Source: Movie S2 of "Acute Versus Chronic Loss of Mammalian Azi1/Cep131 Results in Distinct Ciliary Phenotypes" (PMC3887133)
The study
The authors study what Azi1 does in mouse cells and in mice carrying a gene trap in Azi1, comparing mutant animals with wild-type ones in several ciliated tissues and in sperm, whose tail (flagellum) is a specialised cilium.

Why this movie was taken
It is the wild-type (Azi1+/+) control for a comparison with sperm from Azi1 mutant males. Live sperm were dissected from the cauda epididymis into M2 medium and filmed in a sealed capillary tube. For the matching still figure, wild-type sperm were diluted 1:5 in 1% methyl cellulose, used to aid imaging; this movie is probably the same preparation, but its caption does not say so. Transmitted light, greyscale, no fluorescent marker; one panel. Each sperm has a head and a long thin flagellum. Nikon AZ100 macroscope, 5x objective at zoom 5, camera at 30 frames per second; 500 frames. No clock or scale bar is printed, and the playback rate relative to real time is not stated.

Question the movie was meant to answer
What is the motility of wild-type cauda sperm under these imaging conditions, as a reference for the mutant?

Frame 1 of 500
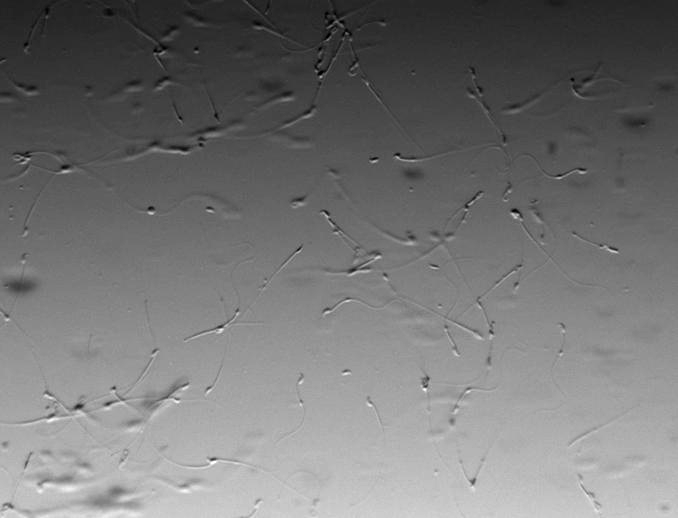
These are wild-type mouse sperm from the cauda epididymis, where sperm are stored nearly mature and held quiet until release. Each cell carries a condensed nucleus in its head and one long flagellum, a specialised cilium built on a 9+2 microtubule axoneme. Near the head, the midpiece wraps the axoneme in mitochondria; beyond it, the principal piece is stiffened by a fibrous sheath and makes much of its ATP by glycolysis. From other work, dynein arms slide neighbouring doublets, and alternating activity across the axoneme sends bends toward the tip; bicarbonate and calcium in the medium raise cAMP through soluble adenylyl cyclase and start vigorous beating. The movie sets the normal motility against which Azi1 mutant sperm can be judged.

Dozens of sperm lie in all directions and at several depths, with some crossing or clustered. Many have a full-length tail, visibly thicker near the head and tapering away, so flagellar assembly looks grossly normal. Some tails hold smooth arcs or S-shaped bends, as a flagellum caught mid-beat would, while others are nearly straight. One frame cannot separate beating from immotile cells. If methyl cellulose is present, its viscosity probably slows the beat and reshapes the bends.

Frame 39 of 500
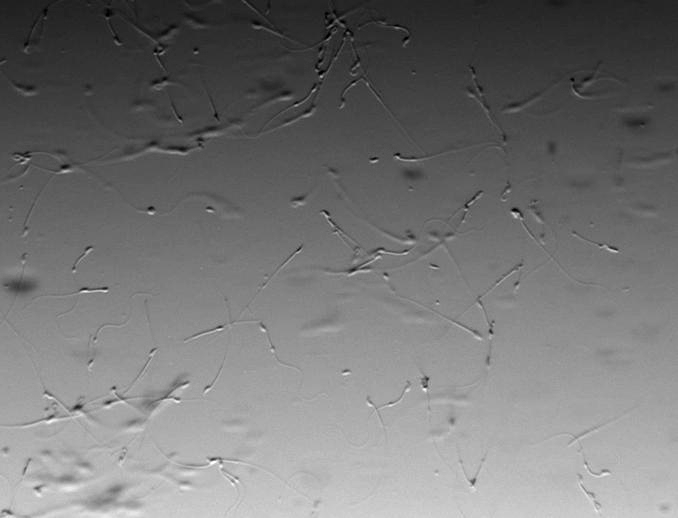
Motile wild-type sperm are swimming forward strongly, so their axonemes are turning dynein-driven doublet sliding into propulsive bends. Below the middle, one sperm comes down from above and bends rightward while another swims leftward across an immobile cell; they meet nearly head to head at about frame 22 and have passed by 26. The leftward cell then turns upward, covering about two-thirds of a body length in a dozen frames with its head leading and its tail re-forming arcs and S-shapes, while the other crosses the immobile cell and also turns upward. Others cross the field in different directions among stationary cells, which rules out bulk flow carrying them. Such progress needs bends travelling mainly from head to tail.

Many other sperm keep the same place and tail shape throughout. They are probably dead, damaged in dissection, short of ATP or stuck to the glass; morphology cannot say which. Some hold fixed curves, so my earlier reading of arcs as mid-beat was too generous. The wild-type reference is therefore a mixed population, and the mutant comparison should consider both the motile fraction and how well its members progress.

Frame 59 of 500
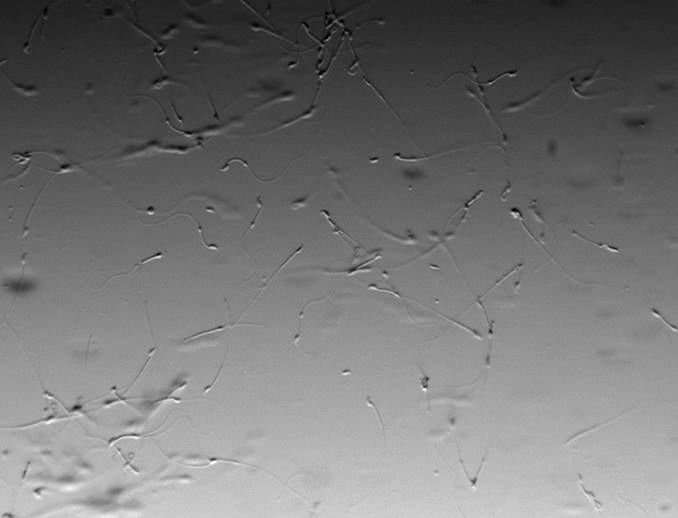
The motile wild-type sperm sustain progressive swimming, mostly along gently curved rather than straight courses. Several cover roughly one body length over these 20 frames, very roughly 190 µm/s if playback matches capture and sperm are about 120 µm long. Bends of both signs form along their tails, so dynein activity is probably switching between opposite sides of the axoneme. Moderate bends and steady courses fit activated motility rather than the calcium-driven, whip-like beating of hyperactivation. The curves probably reflect a slightly lopsided beat: mouse sperm that do not roll swim in circles set by their waveform asymmetry [PMC4354980].

One cell near the left edge differs. Its head and midpiece stay straight, tilting slowly as one rod while only the tail beyond bends, and it covers just half a body length. Its midpiece could be stiffened or weakly driven, or it could be bending along the viewing axis, where curvature would not show.

One sperm leaves the tangle at the top, and two others cross among immobile cells at lower left without stopping. Crowding therefore does not necessarily trap a cell that generates enough thrust. The non-moving neighbours still keep their tail shapes.

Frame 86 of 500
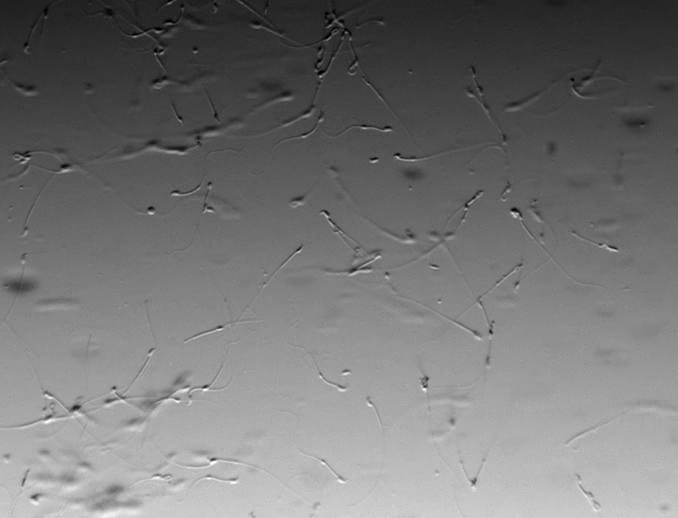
The motile sperm keep converting flagellar bending into sustained forward travel. Two swim one behind the other down the lower middle, each with its tail re-forming shallow S-shapes. The leader covers about 1.4 body lengths in 27 frames, matching my earlier rough speed estimate. An out-of-focus sperm crosses the lower left at similar pace, so vigorous swimming is not confined to one depth.

Another sperm curves down past immobile cells without stopping, and its neighbours hardly move. Its gentle turn probably reflects bends larger to one side than the other, although nearby cells or surfaces could also steer it.

The slow cell at left still swims with a rod-straight midpiece, at about half the others' pace, and by frames 80 to 86 its head lies across an immobile cell. A second, faster sperm arrives there from above, and the sharp bends beside the slow cell are this newcomer's. Two kinds of motile cell thus meet: one bends its midpiece freely, the other hardly at all in the image plane. One weak swimmer among many vigorous ones is compatible with normal wild-type variation.

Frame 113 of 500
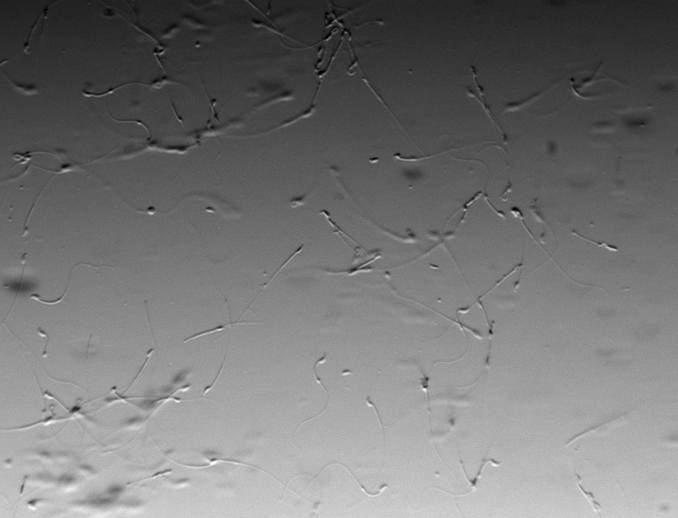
Motile sperm generate enough thrust to pass through obstacles and keep swimming. At lower left, one travels leftward through the tangle of immobile cells, then turns and leaves upward. Near the centre bottom, another bends its front tail into a hook beside two immobile cells and swings from a downward to an upward course. The bend probably adds turning torque, although contact or hydrodynamic interaction could also steer it.

On the left, the two sperm that met over an immobile cell part. The faster one passes over a second fixed cell and swims off diagonally with a full S-shaped tail, covering nearly half a body length in the last nine frames. Bend shapes alternate as it goes, so its sharp bends are phases of a progressive beat and argue against sustained hyperactivation. The slower one, midpiece still straight, turns upward into the long band of immobile cells. The encounter trapped neither cell, and the difference in pace persists after they separate, so the slow cell's weak progress is its own rather than drag from its neighbour.

The immobile cells still keep their places, even beside passing swimmers, suggesting many are attached.

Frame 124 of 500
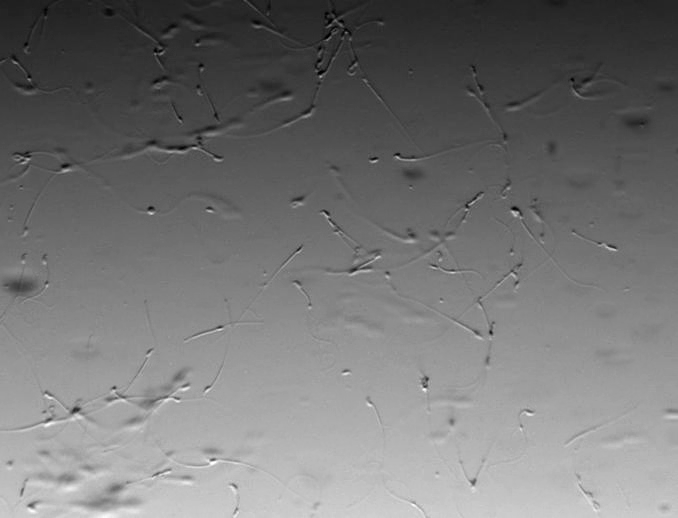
The motile sperm beat fast, bending to opposite sides within a few frames. The cell that turned upward from two immobile neighbours has a hooked front tail at frame 113, a straighter one at 114 and a hook again at 115; later it is curved the other way at 121, hooked at 122, reversed at 123 and hooked at 124. A sperm nearer the centre also hooks at 123 and is reversed by 124. The hook is therefore one phase of an alternating beat, not a locked state. It probably reflects stronger dynein-driven sliding toward one side of the axoneme.

If playback is real time, a cycle of two to three frames is roughly 10 to 15 Hz, close to the fastest rate this sampling can resolve, so a faster beat could be aliased. The first cell still advances about half a body length, so its uneven beat yields steady thrust, again short of evidence for hyperactivation.

Another sperm swims down onto an immobile cell without displacing it, consistent with attachment.

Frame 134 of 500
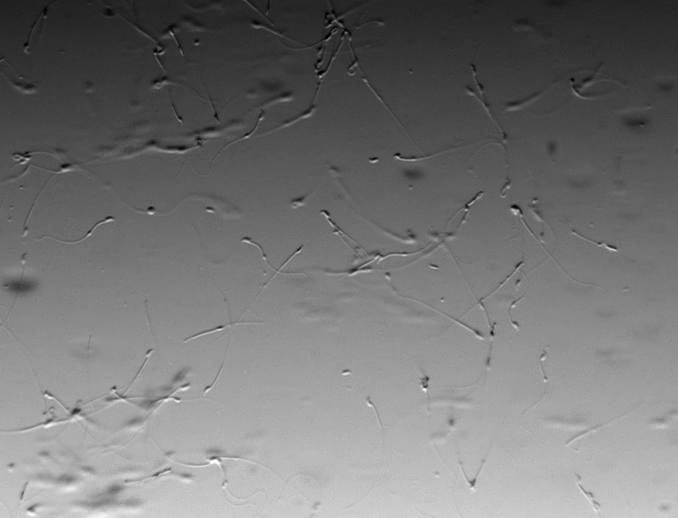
The motile sperm keep a fast alternating beat, and some change course while swimming. The cell near the centre curves to one side by frame 124, the other by 126, hooks sharply at 130 and is reversed again by 132. Such quick reversals again fit a dynein switch between opposite sides of the axoneme. The cell advances more than half a body length in these ten frames, crossing an immobile sperm without shifting it.

At left, a sperm turns from upward to rightward as it leaves an immobile neighbour, then carries an S-shaped tail through about a body length. Another swings upward out of the upper-left tangle. Unequal opposing bends could turn them, but contact with neighbours remains possible.

At the bottom, a two-tailed unit swims up onto a fixed cell. Two tails, each with its own small bump, converge on one head-like body as it comes into view by frames 123 to 127, so they were already joined when it arrived. It nearly stops against the fixed head from about 131, its tails still bending, so contact probably blocks it while dynein drive continues.

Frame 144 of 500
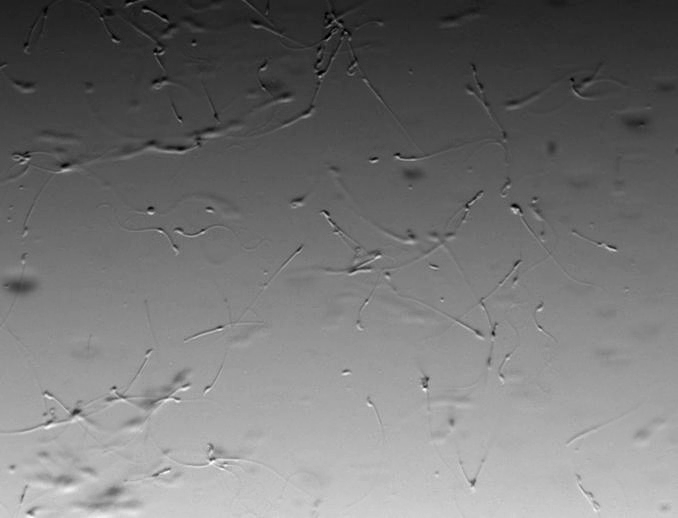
The two opposing sperm drive themselves toward a near-collision, each covering a little over half a body length in ten frames. The one moving left holds its course while the other veers down past it. Its turn begins before the heads meet, so an uneven beat or hydrodynamic interaction is likelier than a simple bounce.

Both axonemes switch sides about once per frame. From frame 134 to 144 each front tail flips between two shapes almost every frame, hooked one way and then bowed or straightened the other, so the same shape returns every second frame. If playback is real time, that is a beat near 15 Hz. Two samples per cycle is the limit of what this frame rate can follow, so the exact rate, and the direction of wave travel, cannot be read from shapes alone; viscosity prevents coasting, so the steady advance still requires net tipward bending. Such a beat means dynein activity passes from one side of the axoneme to the other in roughly 30 milliseconds.

The two-tailed unit at the bottom works free of the fixed head from about frame 139, pushing past without shifting it.

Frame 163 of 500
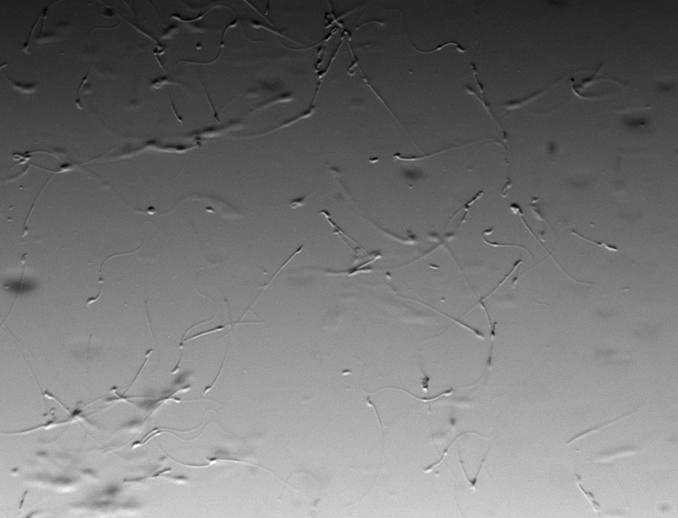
The two-tailed unit near the bottom swims clear of the fixed cell, its flagella beating almost in step. By frame 163 the tails carry matching waves, each with its own bump at the usual midpiece distance, and both run into one head-like body that never divides. Fluid coupling between neighbouring flagella can synchronise beats, but a lasting join at the front fits two sperm stuck by their heads, or one sperm with two tails, better than chance companions. The heads are too small here to tell which. The unit advances a little more slowly than the single swimmer above it, so doubling the tails brings no visible speed gain.

The sperm that veered downward meets an immobile cell at about frame 157, bends along its side, then leaves from its end by 163, without visibly displacing it. Here contact itself steers a swimmer. Its former opponent curves from leftward to downward with no neighbour close by, its tail bends reversing, so a modestly asymmetric beat probably turns it.

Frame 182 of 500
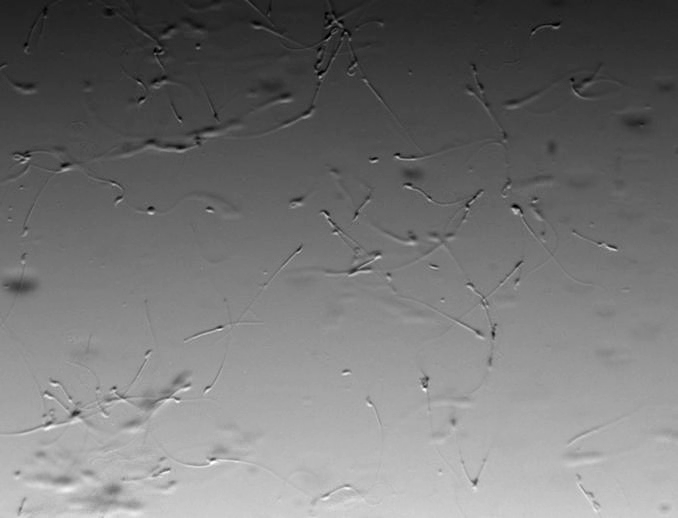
Two motile sperm cross paths without either losing pace. One heads down in the lower left. The other swims leftward through the fixed cells, passes over their tails, and turns up and away by frame 182. The first reaches the second's trailing flagellum near frame 179 and veers down past it. Each covers roughly 1 to 1.2 body lengths in 19 frames, about 180 to 220 µm/s under the earlier assumptions. Contact or flow from the neighbour's beating tail probably turned the first cell. The second hooks its front tail at about frame 169 but keeps advancing, again a passing phase of its beat.

Both swimmers carry a small bump about a quarter of the way down the tail, at a constant distance from the head. It is probably a cytoplasmic droplet, a residue of spermatid cytoplasm that migrates from the neck to the annulus at the end of the midpiece, although how many cauda sperm keep it is debated [PMC4554921]. It does not prevent vigorous swimming here.

The two-tailed unit turns downward and leaves after frame 173. The two adjacent dots then visible are its tail bumps, with the single head-like body ahead of them, so they do not settle whether it holds one cell or two.

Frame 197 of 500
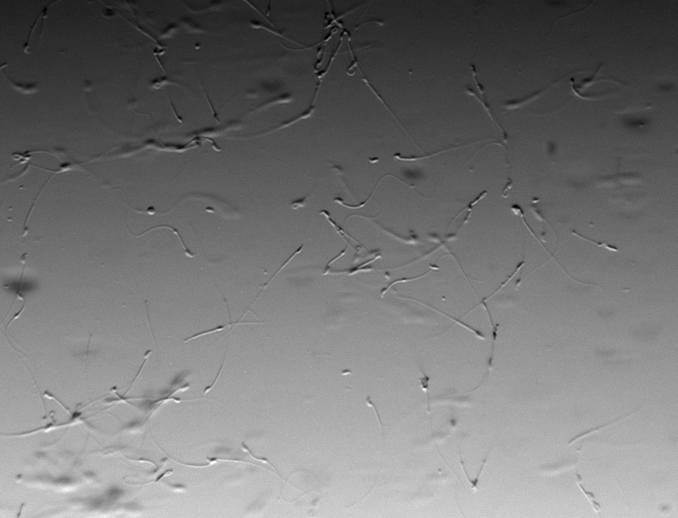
The motile sperm keep up similar thrust across the field. Clear swimmers cover roughly 0.6 to 0.9 body length in 15 frames, about 150 to 215 µm/s under the earlier assumptions, so the cells seen crossing earlier sit within a normal spread.

The sperm leaving the lower-left tangle turns up the left side while its front tail alternates: its head is bent leftward at frames 185, 187 and 189, and the tail straightens or reverses at 186, 188 and 190. A hook is thus a phase of the beat and does not by itself predict the turn; the net path probably depends on asymmetry averaged over whole beats, plus contact or nearby surfaces. Another, passing below a fixed cell at left centre, hooks its front tail down at about every third frame, 187, 190, 193 and 196, with other shapes between, while advancing steadily. That is near 10 Hz if playback is real time. It too has a bump partway down its tail, so retained droplets seem common here.

At the bottom, a sperm swims along a fixed cell's tail, then points its head away without displacing it.

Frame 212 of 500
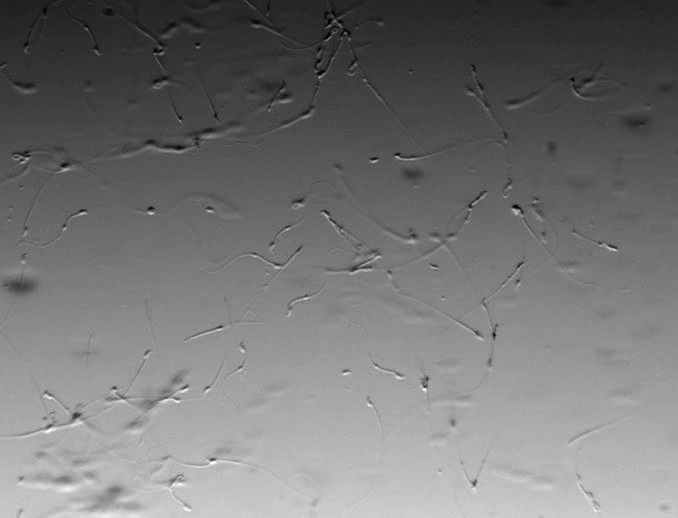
The motile sperm keep turning alternating bends into thrust. The left-centre swimmer shows how: an arch formed just behind the head at frame 203 lies further back at 204, and a new one forms behind the head at 205 while an arch remains near mid-tail. This is what bends passing toward the tip and pushing on viscous fluid should look like, although at so few samples per cycle the tipward direction is partly inferred from the cell's advance. Front hooks at 199, 203, 205, 209, 211 and 214, with opposite or straighter shapes between, suggest a cycle of roughly two to three frames, or 10 to 15 Hz if playback is real time, or faster if beats were missed.

The sperm that had pointed away from the fixed cell's tail at the bottom now leaves, covering about a body length with its probable droplet, so that contact did not trap it. Near the centre, one swimmer turns from downward to rightward; at the left edge, another turns from upward to rightward. Asymmetric beating could cause both turns, though the left one passes close to a fixed cell.

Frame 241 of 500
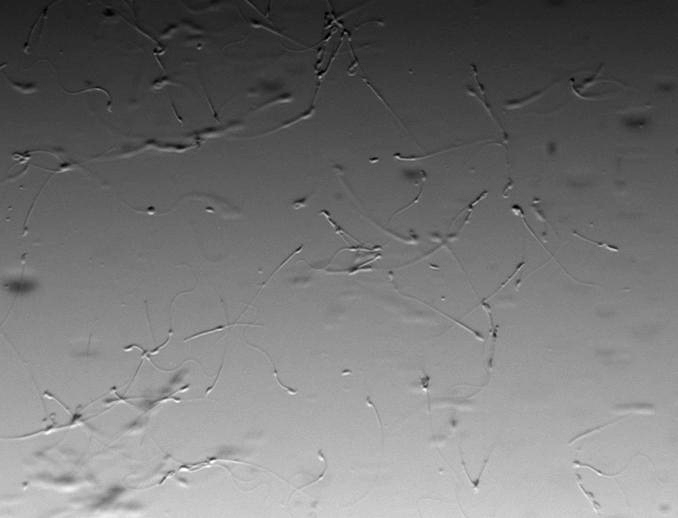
The motile sperm keep up thrust through repeated encounters. Two meet head to head near frame 217, pass by 222 and swim on in opposite directions, one toward the lower-left fixed cells, the other up to the central cluster. A third crosses the fixed cells downward, then bears right. They cover roughly 1 to 1.4 body lengths in 24 frames, about 150 to 205 µm/s under the earlier assumptions, so close passes cost little thrust. A fourth, arcing in from the left without such an encounter, is only slightly faster.

The clearest swimmers all carry the bump at a similar distance behind the head, strengthening the droplet reading. In the upward swimmer at frames 227 and 231, the tail bends sharply there while the part ahead stays fairly straight. The mitochondria-wrapped midpiece may resist bending, but a passing wave could look the same.

Below the centre, another sperm reaches an immobile cell, turns upward, then runs alongside a second fixed cell by 241. Contact or hydrodynamic coupling probably steers it, without visible trapping.

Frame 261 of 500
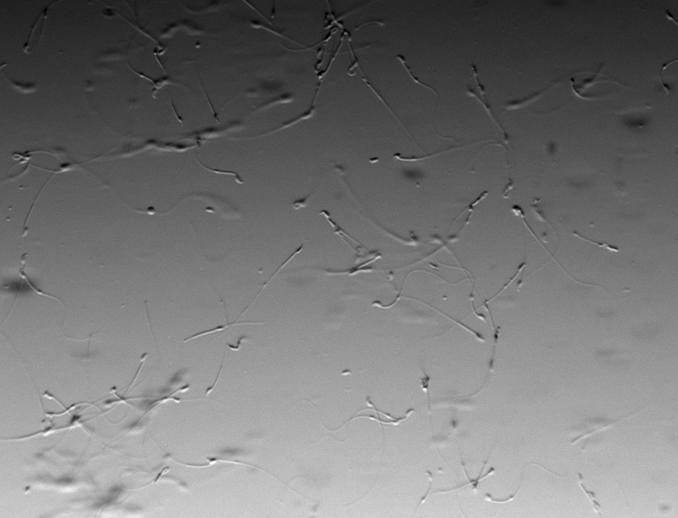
The motile sperm keep converting alternating bends into travel, and one shows that this travel is three-dimensional. Below the central cluster, a blurred cell drifts leftward and downward, shrinks almost to a dark point by frames 253 to 255, then sharpens into a tightly hooked front by 258 to 261 while its sideways progress nearly stops and its neighbours' focus holds. It is probably swimming partly along the viewing axis, so the earlier speeds are minimum, projected values, and its hook may be exaggerated by foreshortening.

Other cells still cover roughly 1 to 1.5 body lengths in 20 frames: one runs up the left side, another passes through the long band of immobile cells at upper left, and a third swims up from the centre.

Near the centre bottom, two swimmers converge on an immobile cell at about frame 251 and stay side by side, their tails overlapping. The leading head advances only about a third of a body length by 261, roughly a quarter slower than its approach. Contact or hydrodynamic drag probably costs thrust here, yet the fixed cell keeps its place.

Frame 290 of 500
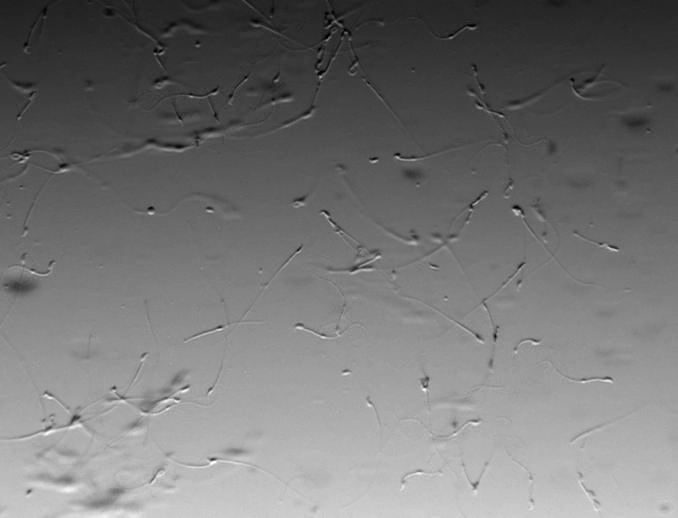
The motile sperm regain speed after contact, so the slowing at the fixed cell was temporary. Near the bottom centre, the leading head of the two converging swimmers advances only about a sixth of a body length by frame 266, then roughly twice that by 271. Two nearby swimmers then separate, one up and one down. They are probably that pair, though several cells cross here and identities are uncertain. The immobile cell stays put, so drag or steric contact probably cost thrust without adhesion trapping them.

A sperm entering from below curves to the right and covers about 1.6 body lengths in 29 frames, its tail reversing between opposite bends. Unequal beating or neighbour flow could turn it.

The cell that seemed to swim along the viewing axis stays hooked with little sideways travel until about 271, then moves down beside a fixed cell and appears to reach the lower-left tangle by 290. That supports a passing out-of-plane turn rather than failing dynein drive.

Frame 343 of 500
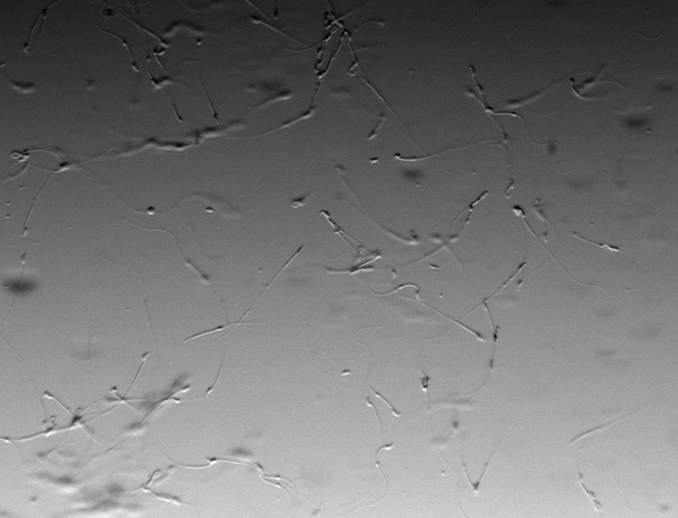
The motile sperm turn steadily without stopping, and two now trace long arcs in the same sense. One leaves the lower-left tangle, heads up through open fluid, bears right and points downward by frame 343, a turn of roughly 180°. It covers about two and a half body lengths in 41 frames at a fairly steady pace, close to 215 µm/s under the earlier assumptions. The other starts hooked beside a fixed cell at the left, swims right, then down, and appears to slip through the tangle and leave leftward. It slows modestly near frame 317 as it passes a fixed head, then speeds up.

Much of the first arc lies far from visible neighbours, which strengthens asymmetric beating over contact as its cause; in other mouse sperm, circular paths come from an asymmetric waveform in cells that do not roll [PMC4354980]. Its tail still carries opposing bends, so dynein activity probably favours one side only slightly. A nearby glass wall could also bias the turn. Elsewhere in the field other swimmers arc the opposite way over the same frames, so two matching arcs do not establish a common handedness.

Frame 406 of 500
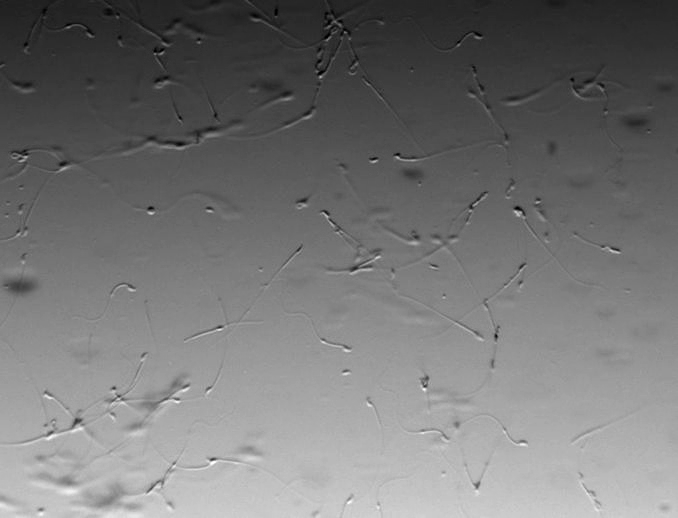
The motile sperm keep thrust and steering working together, and their turns now run both ways. One leaves the lower-left tangle heading upward and bears right by frame 406, echoing the earlier arc. Another, above the tangle, swings from rightward to downward between frames 385 and 395. A third, probably the cell rising near the bottom centre at 343, turns the opposite way, going left by 364 and then hooking its front down-left beside a fixed cell by 375.

Mixed turns argue against a single handedness or an asymmetry shared by all the axonemes. A sperm with one fixed beat bias would still turn oppositely when seen from its other face, so rolling or swimming near opposite glass walls could explain the difference.

A fourth cell holds a nearly straight downward course, covering roughly 0.6 body length per ten frames, about 210 µm/s under the earlier assumptions. Thrust shows no obvious decline, and immobile cells remain in place.

